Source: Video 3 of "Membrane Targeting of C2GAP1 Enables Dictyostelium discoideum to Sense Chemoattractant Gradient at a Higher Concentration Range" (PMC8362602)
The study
The authors ask how C2GAP1, a RasGAP, is brought to the plasma membrane and what it does in the response of Dictyostelium cells to the chemoattractant cAMP, comparing wild-type cells with cells lacking the protein (c2gapA–).

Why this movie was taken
To compare the two genotypes under a uniform, high dose (10 µM) of Sp-cAMPS, a cAMP analogue. Left panel wild type, right panel c2gapA–. Green is PHCrac-GFP, a probe that binds the lipid PIP3, so its position in the cell reports where PIP3 is. Red is Alexa 594 dye mixed with the stimulus, showing when it reaches the cells; the caption puts addition at time 0. Cells were pretreated with 5 µM latrunculin B for 10 min to remove the actin cytoskeleton and are immobile. Confocal imaging; clock in minutes; scale bars 5 µm. The right panel is black in the last frame, where the left clock reads 5.468 min. Identification rests on file number and layout; the dose is not printed.

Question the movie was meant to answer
How does the distribution of the PIP3 probe behave over time after uniform stimulation, and does it differ between the two genotypes?

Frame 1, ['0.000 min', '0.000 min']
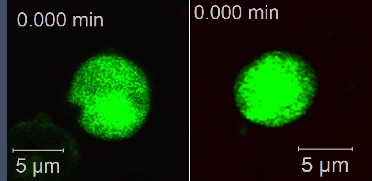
Dictyostelium cells read extracellular cAMP through the receptor cAR1, which splits a heterotrimeric G protein. Gβγ helps switch on Ras, and Ras-GTP activates PI3K, which makes PIP3 on the inner leaflet of the plasma membrane, while PTEN removes it. RasGAPs such as C2GAP1 push Ras back to its GDP form, so in wild-type cells a uniform stimulus normally gives a PIP3 burst that then subsides, as known from earlier work. Sp-cAMPS resists phosphodiesterase, so the receptors should stay occupied, and any decline in PIP3 would have to come from inside the cell. With latrunculin B, actin feedback and protrusions are removed too, leaving the signalling network on a nearly fixed membrane. The test is whether losing C2GAP1 changes how PIP3 rises, falls or becomes patterned.

Both cells are now at rest. They are rounded, as expected without F-actin, and PHCrac-GFP fills the cell interior with no bright rim, so little PIP3 is available to hold the probe at the membrane. Each cell has a brighter interior zone, compact in the wild type and broad in c2gapA–, probably nuclear probe or thicker cytoplasm; saturation there prevents comparing probe levels between genotypes. No clear dye signal surrounds either cell, so the stimulus has not visibly arrived.

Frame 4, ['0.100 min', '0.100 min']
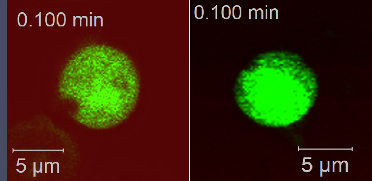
The wild-type cell has now met the stimulus but has not yet built a detectable PIP3 signal. Dye surrounds it by 0.067 min (about 4 s), and roughly 2 s later PHCrac-GFP still fills the interior with no bright rim. From earlier work, PIP3 probes usually peak at the membrane about 5–10 s after cAMP, so Ras and PI3K may already be switching on while PIP3 remains too scarce to pull in the probe. The flow of added solution jolted the cell during the scan. It is round again, with the same notch, so the brief distortion was not a contraction or protrusion. Its interior bright zone is fainter, which a small focus shift could explain, so this is not evidence of recruitment.

The c2gapA– cell is only just being reached: very faint dye appears partway through this scan, and the probe is still cytosolic, so it has had almost no time to respond. Responses should therefore be timed from dye arrival in each panel, rather than from the shared clock.

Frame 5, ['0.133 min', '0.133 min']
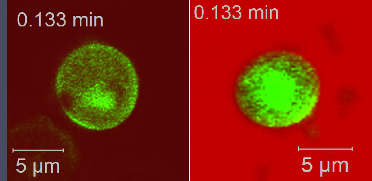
The wild-type cell has switched on PIP3 production over most of its membrane. PHCrac-GFP now forms a thin rim while the outer cytoplasm dims, as expected if probe leaves the cytosol to bind new PIP3. This appears about 4 s after dye arrival and was absent 2 s earlier, so receptor, G protein, Ras and PI3K probably needed a few seconds to make enough lipid. The cell is still round, so recruitment does not need intact F-actin or protrusion. The rim is somewhat uneven, stronger on the sides away from the notch, but one section cannot show whether this is patterning. The central bright zone persists, consistent with a probe pool that exchanges slowly, such as nuclear probe.

The c2gapA– cell now sits in strong dye and is probably already responding. Its saturated interior has shrunk, its outer cytoplasm has dimmed and one edge is brighter, which together fit early recruitment, although there is no continuous rim yet and mixing could have shifted focus. The stimulus reached it only about 2–4 s after the wild type, so its weaker rim here is not yet a genotype effect.

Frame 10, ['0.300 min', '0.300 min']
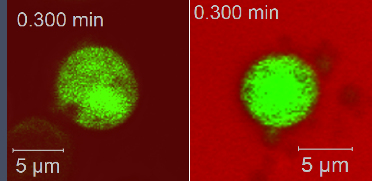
Both cells have completed a brief PIP3 burst and shut it down while the stimulus is still present. The two bursts run in step: by 0.167 min PHCrac-GFP had formed a rim around each cell and drained from the outer cytoplasm, and this was the strongest recruitment in both. The rims weakened at 0.200 min, more clearly in c2gapA–, where the rim was stronger on one side. They faded by 0.233 min and were gone by about 0.267 min, as the probe returned to the cytosol. Dye remains around both cells, though dimmer around the mutant, so washout is unlikely to explain the decline. Probably Ras and PI3K activity fell while PTEN and other phosphatases removed PIP3.

This first decline therefore does not need C2GAP1. Other RasGAPs could do it: DdNF1 is thought to mediate the rapid early attenuation of Ras, and F-actin-free cells lacking it keep Ras active for longer (PMC13163001). What matters next is whether PIP3 stays low.

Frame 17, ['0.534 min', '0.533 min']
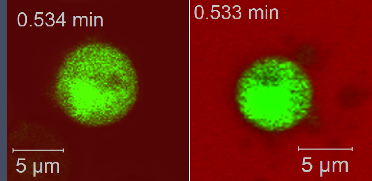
Both cells stay in a quiet phase after the first PIP3 burst: over about 14 s, PHCrac-GFP remains in the cytosol and neither cell rebuilds a clear rim. Dye is still around them. It has fallen by almost a third at the mutant since its arrival, while at the wild type it sits at a flat display ceiling that would hide a decline, so stimulus levels cannot be compared. Sp-cAMPS resists breakdown and the dose is high, so the receptors are probably still occupied while PIP3 is held low downstream. The c2gapA– cell can therefore hold PIP3 low at this stage without C2GAP1, probably through other RasGAPs and PIP3 phosphatases. Any genotype difference would have to come later.

The cell contents do rearrange. The bright interior zone shifts across the wild-type cell as its notch disappears. In the mutant the zone retreats to one side, and a dimmer patch opens opposite. With F-actin gone, weakly anchored cells or their organelles may simply be turning. The mutant's dim patch could also be early probe depletion, but without a matching rim it is not evidence of a second PIP3 rise.

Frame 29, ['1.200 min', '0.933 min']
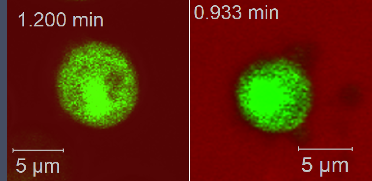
Both cells still hold PIP3 low: PHCrac-GFP stays cytosolic and neither cell rebuilds a continuous rim, although dye remains around them. The quiet phase has now lasted nearly a minute in the wild type and about 40 s in c2gapA–. The panels have drifted apart (1.200 versus 0.933 min), so the mutant has been followed for less time and any later response must be read from its own clock. Adaptation to this point still does not need C2GAP1, probably because other RasGAPs and PIP3 phosphatases suffice.

The changes are inside the cells. In the wild type, a region that excludes probe sharpens beside the bright zone, probably a vacuole moving into the section or enlarging; the bright zone narrows next to it. In the mutant, the dim patch I flagged as possible probe depletion fades within seconds, while the side opposite the bright zone becomes dimmer, still without a rim. That favours turning or organelle movement over an early second PIP3 rise.

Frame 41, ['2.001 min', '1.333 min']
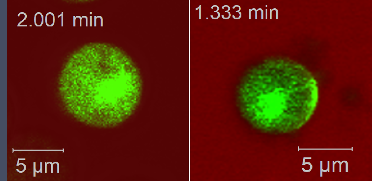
The c2gapA– cell has started a second PIP3 response, and this one is local. A small PHCrac-GFP spot appears at one edge by 1.267 min, and about 4 s later it has become a crescent over nearly a quarter of the outline. The interior had been dimming since about 1.0 min, faster than in the wild type, so recruitment may have begun on membrane above or below this section, unless bleaching or focus explains it. The dye outside shows no new slope across the cell, so symmetry is probably broken from within: Ras and PI3K reinforce each other where activity happens to rise, while PTEN is probably lost there. The dye has, however, dropped to little more than half its first level, so a falling dose might also help release the cell. With F-actin removed and the cell still round, the patch needs neither a protrusion nor an actin scaffold.

The wild-type cell shows no rim or patch through 2.001 min, although its contents keep moving. Without C2GAP1, Ras may be less restrained after the first burst and so cross a firing threshold more easily. This is one cell per genotype, and wild-type cells in latrunculin and caffeine can form travelling Ras and PIP3 waves (PMC6432713), so the wild type might still fire later.

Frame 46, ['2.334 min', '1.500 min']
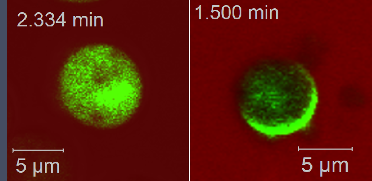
The c2gapA– cell's second PIP3 response is growing and feeding on the whole probe pool. In 10 s the PHCrac-GFP crescent lengthens from about a quarter to nearly half of the outline and becomes much stronger. One end jumps about 65° (roughly 4 µm) along the membrane within the first 2 s, then advances more slowly, while the far side stays bare. PIP3 domains in other latrunculin-treated cells travel at about 10 µm/min (PMC8479871), so the jump looks too fast for membrane igniting bit by bit. More probably that stretch fired almost together, or a patch outside the section came into view. The slower advance afterwards fits Ras and PI3K igniting neighbouring membrane. The other end reaches further by 1.467 min but is thinner at 1.500 min, hinting that the patch may start to travel. The sharp limit suggests that PTEN or other inhibition still holds the rest.

The bright interior zone drains as the crescent builds, so in this cell it is a readily exchanged pool, contrary to my earlier slow-exchange reading, unless it also left focus.

The wild-type cell still has no rim or patch at 2.334 min, well past when the mutant fired.

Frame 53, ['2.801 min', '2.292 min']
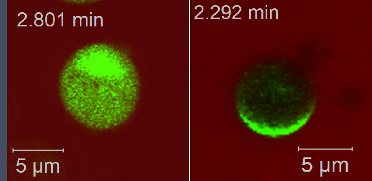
The c2gapA– cell is sustaining a polarized PIP3 domain rather than ending its second response as it ended the first. The PHCrac-GFP crescent occupies much the same side at 1.533 and 2.125 min. That clock gap hides any intermediate loss and re-formation, but persistence is the simpler reading. One arm then recedes by 2.225 min, leaving about a third of the outline occupied, while the other end holds. I suggested the patch might travel; it mostly contracts in place instead. PTEN or inhibition spreading from the bare membrane probably reclaims that edge, while Ras and PI3K feedback maintain the core. The interior keeps dimming, but the crescent now thins too, so bleaching or focus may contribute alongside recruitment.

The wild-type cell still holds PIP3 low through 2.801 min. Its bright zone and the adjacent probe-poor region swing together through roughly a quarter turn, favouring rotation of the cell or its contents. No rim forms, so a bright zone reaching the edge is not a PIP3 patch.

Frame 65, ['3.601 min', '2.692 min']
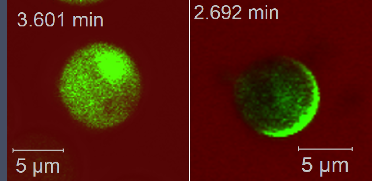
The c2gapA– cell is now moving its PIP3 domain along the membrane rather than simply holding it. Between 2.292 and 2.425 min the leading end of the PHCrac-GFP crescent advances about 75°, while the trailing end retracts only about half as far, so the crescent grows from a third to nearly half of the outline. Unequal ends argue against whole-cell rotation alone, although turning may contribute to such rapid movement. Ras and PI3K are probably igniting fresh membrane ahead while PTEN, RasGAPs or local refractoriness clear the rear, without F-actin. My reading that the patch mainly contracts in place was premature.

The domain then almost stalls: by 2.692 min its leading arm has thinned and the trailing end has crept back, so it is not circling steadily. The cytosol brightens slightly beside it, so bleaching alone does not explain the earlier dimming.

The wild-type cell still forms no rim or patch through 3.601 min; only its contents move, including a briefly visible probe-free spot, probably a vacuole.

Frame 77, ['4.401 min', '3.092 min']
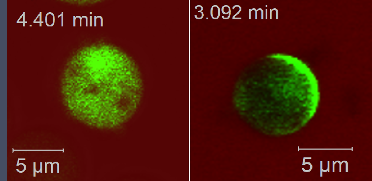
The c2gapA– cell's PIP3 domain has resumed moving along the membrane, so its near-stall was only a pause. The thin PHCrac-GFP arm at one end thickens first, by about 2.83 min. The opposite end then clears quickly, withdrawing about 60° within 8 s, while the strengthened end pushes further around. The centre of the crescent shifts roughly 65° in 24 s, near 10 µm/min, which matches the mean speed of PIP3 domains in other latrunculin-treated cells (PMC8479871). The crescent narrows to about a third of the outline on the way and covers roughly 40% at the end.

Growth ahead with loss behind suggests a travelling excitable domain: Ras and PI3K ignite fresh membrane while PTEN, remaining GAPs and refractoriness probably extinguish the old side. A limited supply of shared activators or PI3K substrate could hold its size. The thickness changing along the crescent argues against cell rotation alone. By 3.059–3.092 min the rear partly re-extends, so the motion is irregular.

The wild-type cell forms no rim or patch through 4.401 min. Probe-poor spots come and go, probably vacuoles crossing the section or filling and emptying.

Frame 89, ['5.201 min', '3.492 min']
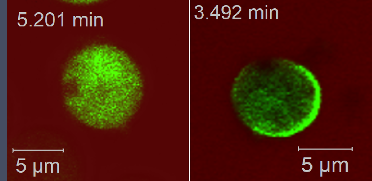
The c2gapA– cell's PIP3 domain first backtracks, then loses its hold to a second site. After 3.125 min the PHCrac-GFP crescent creeps back the way it came: the end that had cleared re-extends by about 50° by 3.259 min, while the opposite end withdraws. A faint patch then appears on the far side and strengthens while the old crescent is still strong but shortening. At 3.392 min the two coexist; by 3.425 min the far patch is the brighter, the old domain is a thin, broken arc, and another thin arc lines the lower flank. Some 4 s later the far patch has gone and a thinner crescent covers about half of the outline, including the lower arc's region.

The second site began to ignite before the first collapsed, so that collapse did not trigger it. The two probably competed for shared PI3K activators or substrate, or each suppressed the other through spreading inhibition. However, the cell's outline also changes and its contents shift, so rolling, or a domain passing above or below the section, could explain part of this fast switch.

The wild-type cell forms no rim or patch through 5.201 min. Its bright zone blurs and a probe-poor region opens at one edge, probably a vacuole.

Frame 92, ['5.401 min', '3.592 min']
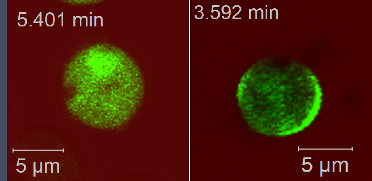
The c2gapA– cell is shrinking its main PIP3 domain while a second site begins to ignite almost opposite. The PHCrac-GFP crescent first thins along its upper arm, then strengthens again on that flank by 3.559 min. Within the next 2 s its lower end clears by about 30°, leaving roughly a third of the outline covered, and a short patch brightens on the far side, where the edge had been only faint.

Ras and PI3K activity probably escapes inhibition there as the first domain weakens. This second appearance of signal across the cell supports competition between excitable sites over rolling alone, though the cell also rounds up slightly and focus could contribute. Whether the new patch takes over or dies is unresolved.

The wild-type cell still forms no rim or patch through 5.401 min, over four minutes after the mutant's second response began on its own clock. Its edge notch opens and partly closes, perhaps a vacuole, while its bright zone sharpens without PIP3 recruitment.

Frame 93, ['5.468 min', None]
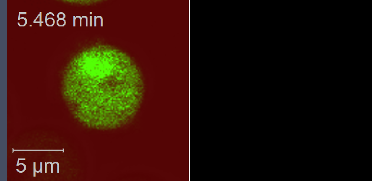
The wild-type cell ends the recording still adapted. At 5.468 min PHCrac-GFP remains cytosolic with no rim or patch, about 5.2 min after the first PIP3 burst ended, and dye still surrounds the cell. Its edge notch fills in within about 4 s, which would fit a contractile vacuole emptying or moving out of the section; a small probe-poor spot remains beside the bright zone.

The c2gapA– recording has simply ended, so whether its far-side patch took over is unknown.

Over the movie, both cells rise and shut off PIP3 once, but only the mutant fires again, from 1.267 min to its last image at 3.592 min, with a mobile, unstable domain. C2GAP1 therefore seems dispensable for the first shutoff, and probably restrains Ras enough afterwards to prevent self-organized PI3K activity. This fits other work in which F-actin-free c2gapA– cells show a first Ras transient like wild type but fail to maintain adaptation (PMC13163001). Here it rests on one cell per genotype and one optical section, Ras itself was not imaged, and dye around the mutant fell to about a third of its first level, so the two cells may not have had the same lasting dose.

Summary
Through cAMP receptors, G proteins and Ras, Dictyostelium cells activate PI3K, which makes PIP3; RasGAPs and PTEN oppose it. Both cells began with PHCrac-GFP in the cytosol. After dye arrival (0.067 min wild type, faint at 0.100 and strong by 0.133 min in c2gapA–), each built a PIP3 rim that was strongest at 0.167 min and gone by about 0.27 min, with dye still present. Both then stayed quiet for nearly a minute.

From 1.267 min the c2gapA– cell fired again, locally. A spot grew into a crescent over nearly half the outline by 1.500 min while the interior lost probe. The domain later moved irregularly (2.3–3.1 min) and backtracked. A far-side patch rose from 3.259 min, briefly outshone it (3.425 min) and vanished, and the far side was brightening again when images ended (3.592 min). The wild-type cell formed no rim or patch through 5.468 min. F-actin was presumably absent, so these dynamics probably arise within the signalling network, with Ras–PI3K feedback spreading PIP3 and inhibition confining it.

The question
After uniform stimulation both cells show a transient PIP3 burst, then return to cytosolic probe. The genotypes differ afterwards: the wild-type cell stays adapted, whereas the c2gapA– cell breaks symmetry into a persistent, mobile PIP3 domain. Frames at 0.133–0.300 min show the shared burst; mutant frames at 1.267–3.592 min against wild-type frames through 5.468 min show the difference.

The movie answers clearly for these two cells, but only partly for the genotypes. It has one cell each, one optical section, a gap in the mutant clock (1.533–2.125 min) and saturated probe. Dye around the mutant falls to about a third of its first level, whereas wild-type dye sits at a display ceiling, so lasting doses cannot be compared. It does not measure Ras or show how C2GAP1 reaches the membrane.

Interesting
The mutant's second response starts about a minute after the first ends. C2GAP1 may be dispensable for fast shutoff but needed later. Other work supports this: under 10 µM cAMP with latrunculin, C2GAP1 leaves the membrane by about 60 s and then returns for up to 180 s, and DdNF1 is thought to handle the early shutoff (PMC13163001). Timing is clear; mechanism is a guess, and falling stimulus could contribute. In the companion low-dose movie (0.01 nM) the mutant cell gives one burst and the wild-type cell none, hinting at greater sensitivity, but it ends before 1.267 min. Image Ras-GTP probes in many cells under perfused stimulus, with C2GAP1 re-expressed or recruited on demand.

The mutant's far-side patch appears while the first domain is still strong, and only then does that domain collapse (3.259–3.425 min); the far side brightens again at 3.592 min. Excitable sites may compete for shared activators or substrate. I am moderately sure of the switch, less of competition, because rolling or focus could contribute. Fast volumetric imaging with a uniform membrane marker and PTEN would test this.

The second crescent empties the interior more than the first burst did, including the bright zone. Local PIP3 may exceed the receptor-driven peak, or probe may become limiting. I am fairly sure of depletion, since the interior later partly brightens again, but bleaching and focus contribute. Unsaturated, ratiometric imaging at different probe levels would separate these.

